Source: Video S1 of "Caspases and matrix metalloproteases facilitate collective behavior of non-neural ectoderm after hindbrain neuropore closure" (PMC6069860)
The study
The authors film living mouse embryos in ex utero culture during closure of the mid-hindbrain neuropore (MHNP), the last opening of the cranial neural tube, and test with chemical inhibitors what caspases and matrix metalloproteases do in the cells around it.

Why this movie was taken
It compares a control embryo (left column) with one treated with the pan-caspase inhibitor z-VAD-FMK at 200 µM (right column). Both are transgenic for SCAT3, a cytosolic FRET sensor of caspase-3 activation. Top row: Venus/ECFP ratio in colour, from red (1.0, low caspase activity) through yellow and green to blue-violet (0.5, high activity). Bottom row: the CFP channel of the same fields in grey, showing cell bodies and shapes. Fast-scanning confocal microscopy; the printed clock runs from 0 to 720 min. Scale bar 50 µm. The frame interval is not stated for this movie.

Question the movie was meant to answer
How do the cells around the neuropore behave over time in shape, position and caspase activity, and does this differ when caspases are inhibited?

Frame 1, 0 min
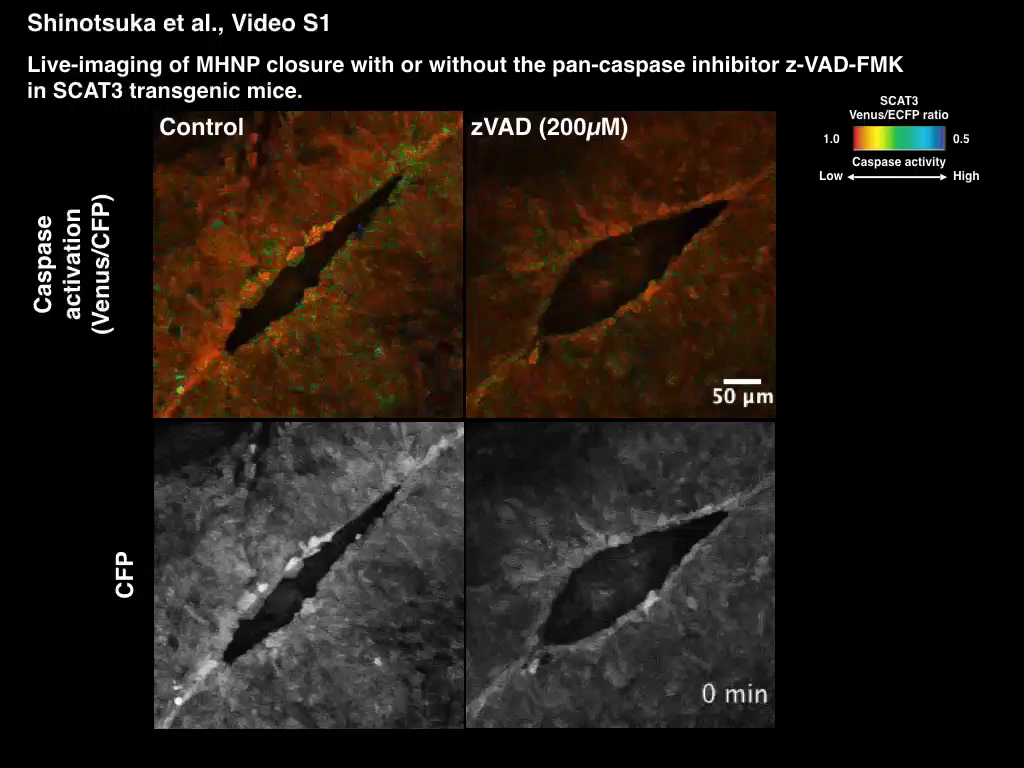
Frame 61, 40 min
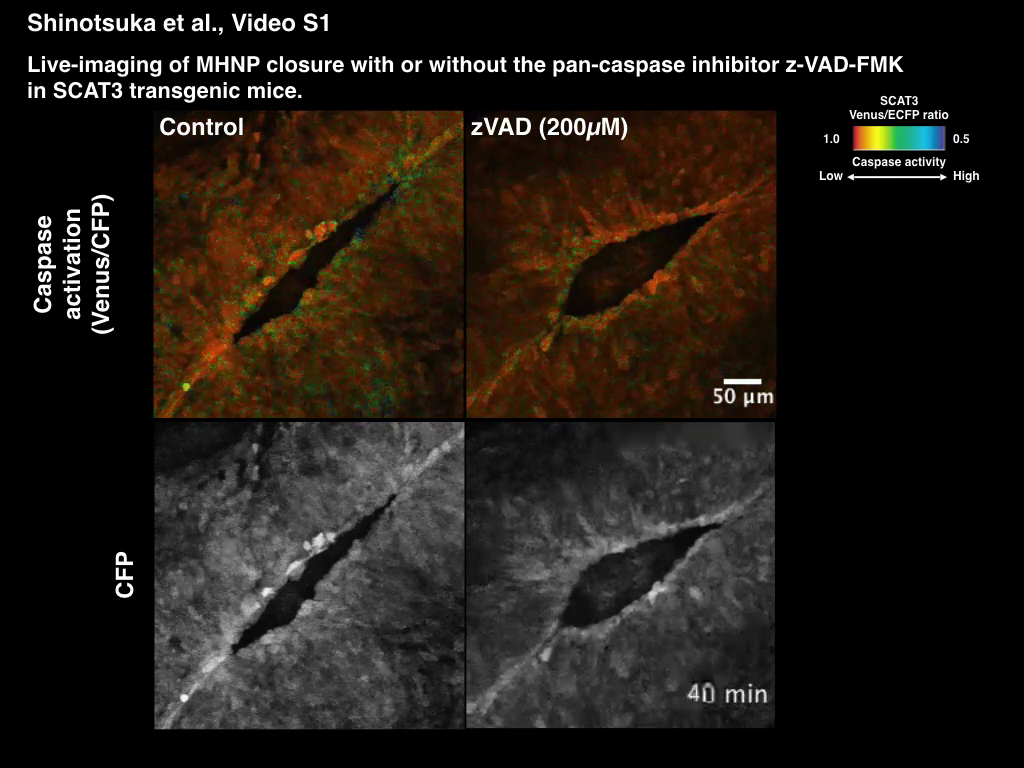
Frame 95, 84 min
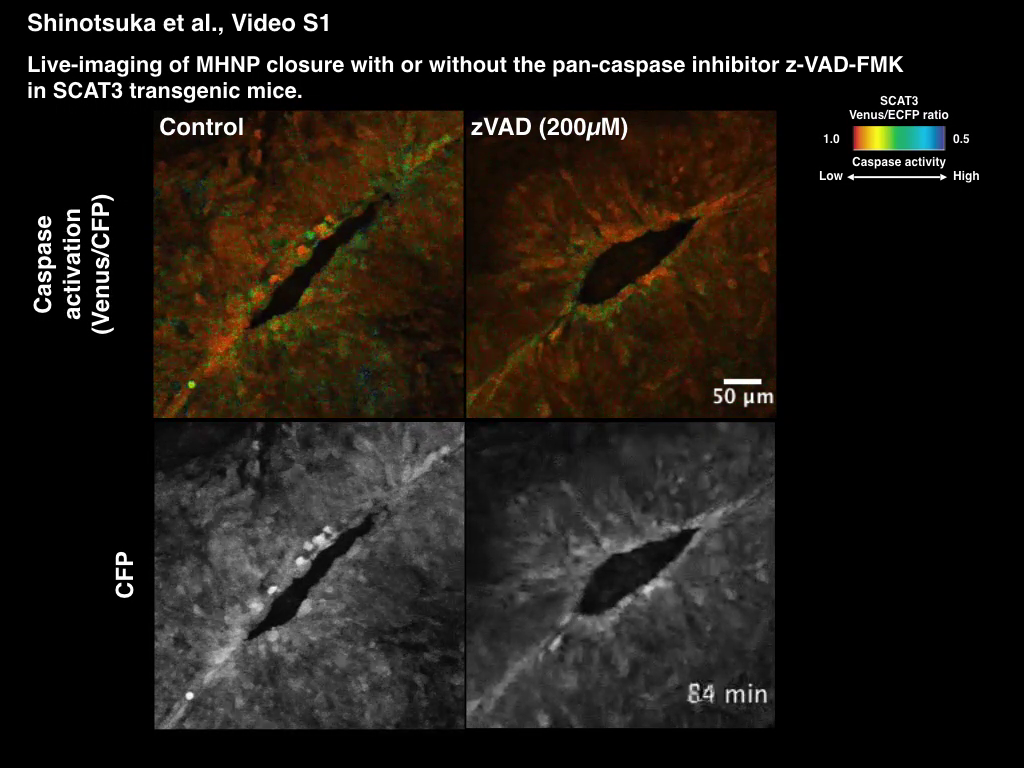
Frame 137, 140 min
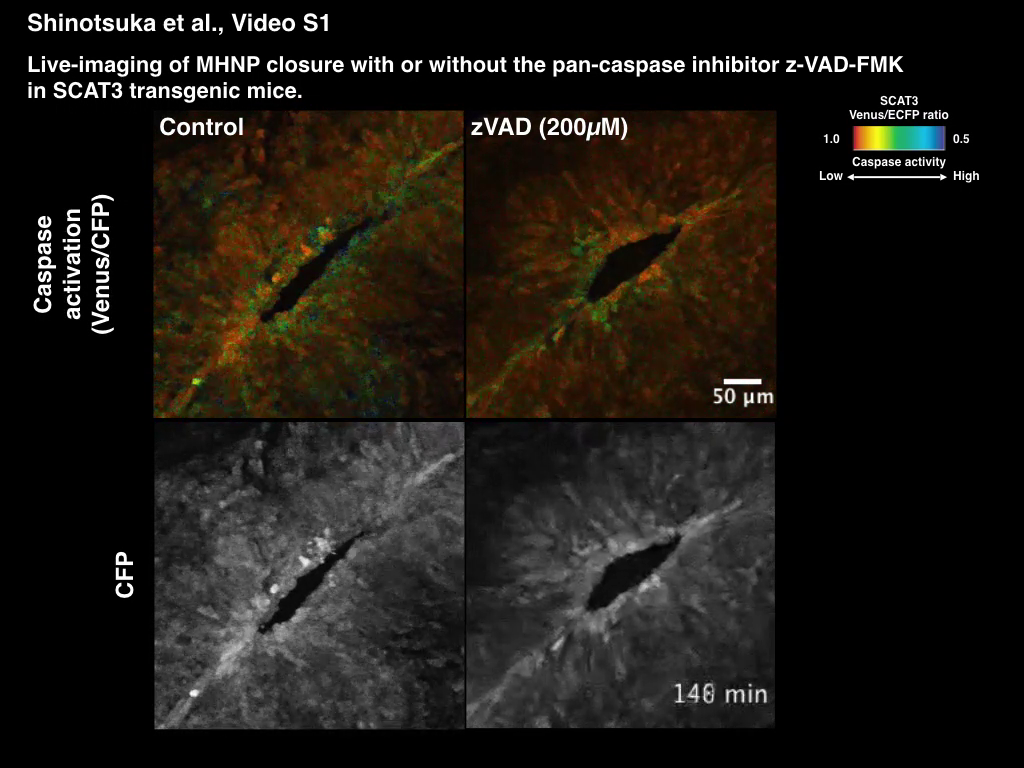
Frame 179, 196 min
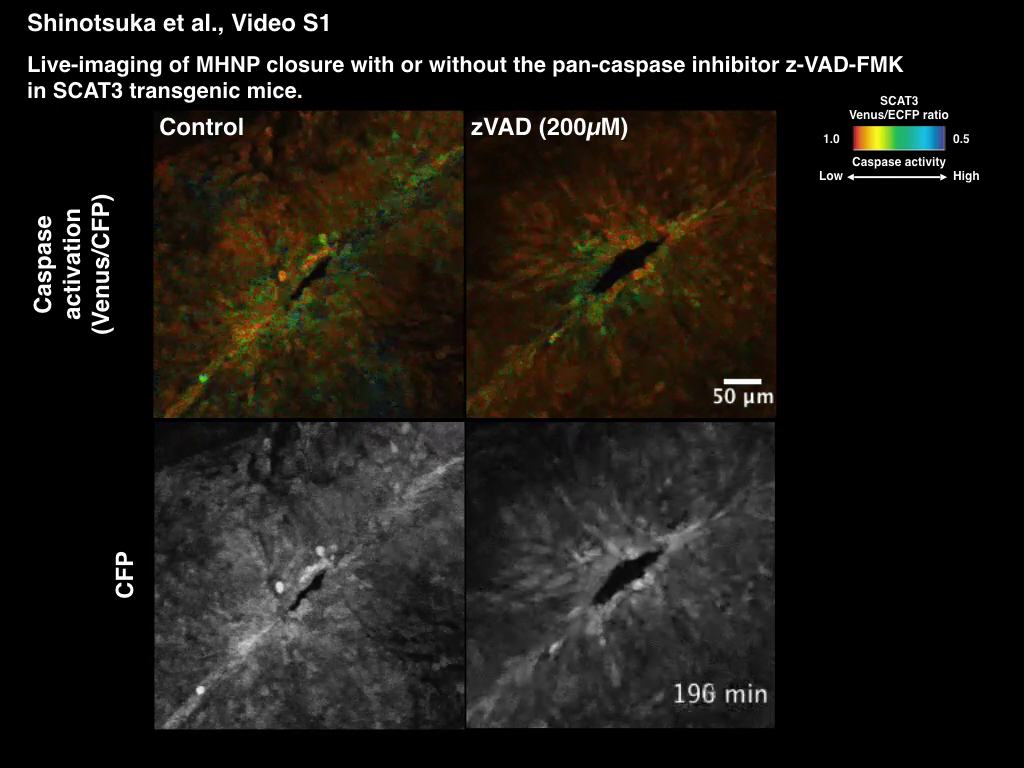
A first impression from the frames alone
A caspase-positive-looking cell stays smooth for over five hours, then vanishes within about two minutes. Frames: this compact cell has an intermediate SCAT3 ratio at 0 min, drops further after about 120 min, never visibly fragments, and is present at 321 min but gone at 323 min. Other control cells break up 20-50 min after their ratio falls. Inference: it may be a separate class of caspase-positive cell that is retained and then shed whole, rather than undergoing classical apoptotic fragmentation. This resembles the round, caspase-positive cells that cling to the folds and then detach (PMC6162505). Alternatives are sudden lysis or leaving the focal plane.

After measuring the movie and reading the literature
A round dying-type cell lingers, then abruptly disappears
In one living mouse embryo, one round cell on the freshly sealed brain seam, with a caspase-sensor reading lower than its neighbours, stayed whole for over five hours and then disappeared between two successive images; whether it was shed, burst or moved out of view cannot be told.

The tests that would explain this event (z-stack, membrane dye, collected medium) cannot be run here, and it rests on 1 cell in 1 control embryo. What follows separates what is seen from what is inferred.

When the last opening of the mouse hindbrain closes, many seam cells die. The source paper describes caspase activation with fragmentation. One control cell in Video S1 behaves differently, much as the first reader said. It sits on the already closed seam, compact and smooth from the first image to frame 273. In the next image it is gone from CFP, without debris and with surrounding tissue unchanged. Other cells are seen breaking into pieces at the gap edge.

Two details need correction. Images are about 4 min apart, so the loss fell within one 4 min interval, not 2 min. The ratio panel keeps the cell one image longer, because it lags slightly. And the sensor ratio was already low, about 0.84 against 0.96 for nearby tissue at frame 61. Most of the later fall to 0.77 is shared by the tissue, which reaches 0.91. Any caspase event therefore probably preceded filming, and the object may be an uncleared corpse.

Two weaker features emerged. Apparent diameter grows from 10.7 to 12.1 µm, but mostly hours before the loss, and a falling background may contribute. After about frame 190 the cell lies 11-15 µm from the tissue it had been riding with, by approximate flow tracking.

Slip followed by loss without remnants favours being washed off whole, about 45%. Growth, a 15% signal fall and sudden loss of a cytosolic protein favour membrane rupture, about 35%. Depth change or clearance stands at about 17%, a movie artefact at 3%. None of these was observed directly.

The behaviour has a precedent. The nearest paper opened, a review, describes caspase-positive cells in this region that do not fragment, are round, stay attached for a time and tumble into the lumen. The original 2011 paper could not be opened, and may already show this ending. What is left is the timing and place of one disappearance. Caspase-driven secondary necrosis is also known (abstract).

The source paper's text and all four figures do not show the cell. The other three movies label nuclei only. Within this movie, a second control cell stayed compact from frame 31 to 205 but then dimmed, and a round zVAD cell remained to the end, so the abrupt ending does not repeat. This is a plausible new instance of a described kind, with its end unresolved.

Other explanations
(a) Lysis in place / secondary necrosis (about 35%). For: apparent swelling (+13% diameter), dimming and a ~15% fall in integrated signal, then all-at-once loss of a cytosolic reporter without fragments; caspase-3 can drive secondary necrosis via DFNA5 (abstract of PMC5216131). Against: most growth came hours earlier and is about 1 px, possibly a threshold or defocus effect; the slow signal fall is partly shared by the field; no ghost or halo; the slip is unexplained.
(b) Leaving the imaged stack, or engulfment (about 17%). For: no z information. Against: surrounding tissue keeps register and focus; H2B stacks are 50-100 slices of 4 µm (SCAT3 stack not stated); clearance would usually be slower.
(c) Editing or codec artefact (about 3%). Against: the cell never returns and is lost from both panels.
Separate class versus ordinary corpse is undecidable: onset preceded filming.

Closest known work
Nearest, opened: PMC6162505, summarising Yamaguchi et al. 2011 J Cell Biol. At the mid-hindbrain folds, conventional caspase-positive cells shrink and fragment; unconventional ones do not fragment, are round, protrude, remain attached for a time, then tumble into the lumen. Same: region, caspase read-out in live embryos, round, whole, attached, then gone. What is left as new: only the timing and place of one ending (closed seam, lost within ~4 min after >5 h). The 2011 paper itself was not reached (guessed id PMC3241719 not in the open collection), so it may already show this.
PMC3742426 (opened by passage): apoptosis runs from beginning to final step of closure; passages read do not describe this ending.
PMC5216131 (abstract only): caspase-3 cleaves DFNA5 to drive secondary necrosis of unscavenged apoptotic cells; shown with cell treatments, bears only on the lysis rival.
PMC6069860 (source, opened): reports fragmentation only.

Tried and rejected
First tracker crashed when it drifted off the panel; redone. Areas before frame 61 merged with the seam and are excluded. Blob surveys were too permissive to count fates: in the control the same cell was split into several tracks and text labels entered the H2B survey, so no rate of fragmenting versus whole cells is claimed. Position-based panel-lag test was inconclusive (best at 0 to +2 file frames); the texture test peaked at +2 in the control but at 0 in zVAD. The claim that other cells break up 20-50 min after their ratio falls was not measured; only break-up itself was seen. Ratio values assume a linear colour bar; CFP peaks of about 246/255 early on are near saturation, so early integrated signal is a lower bound.

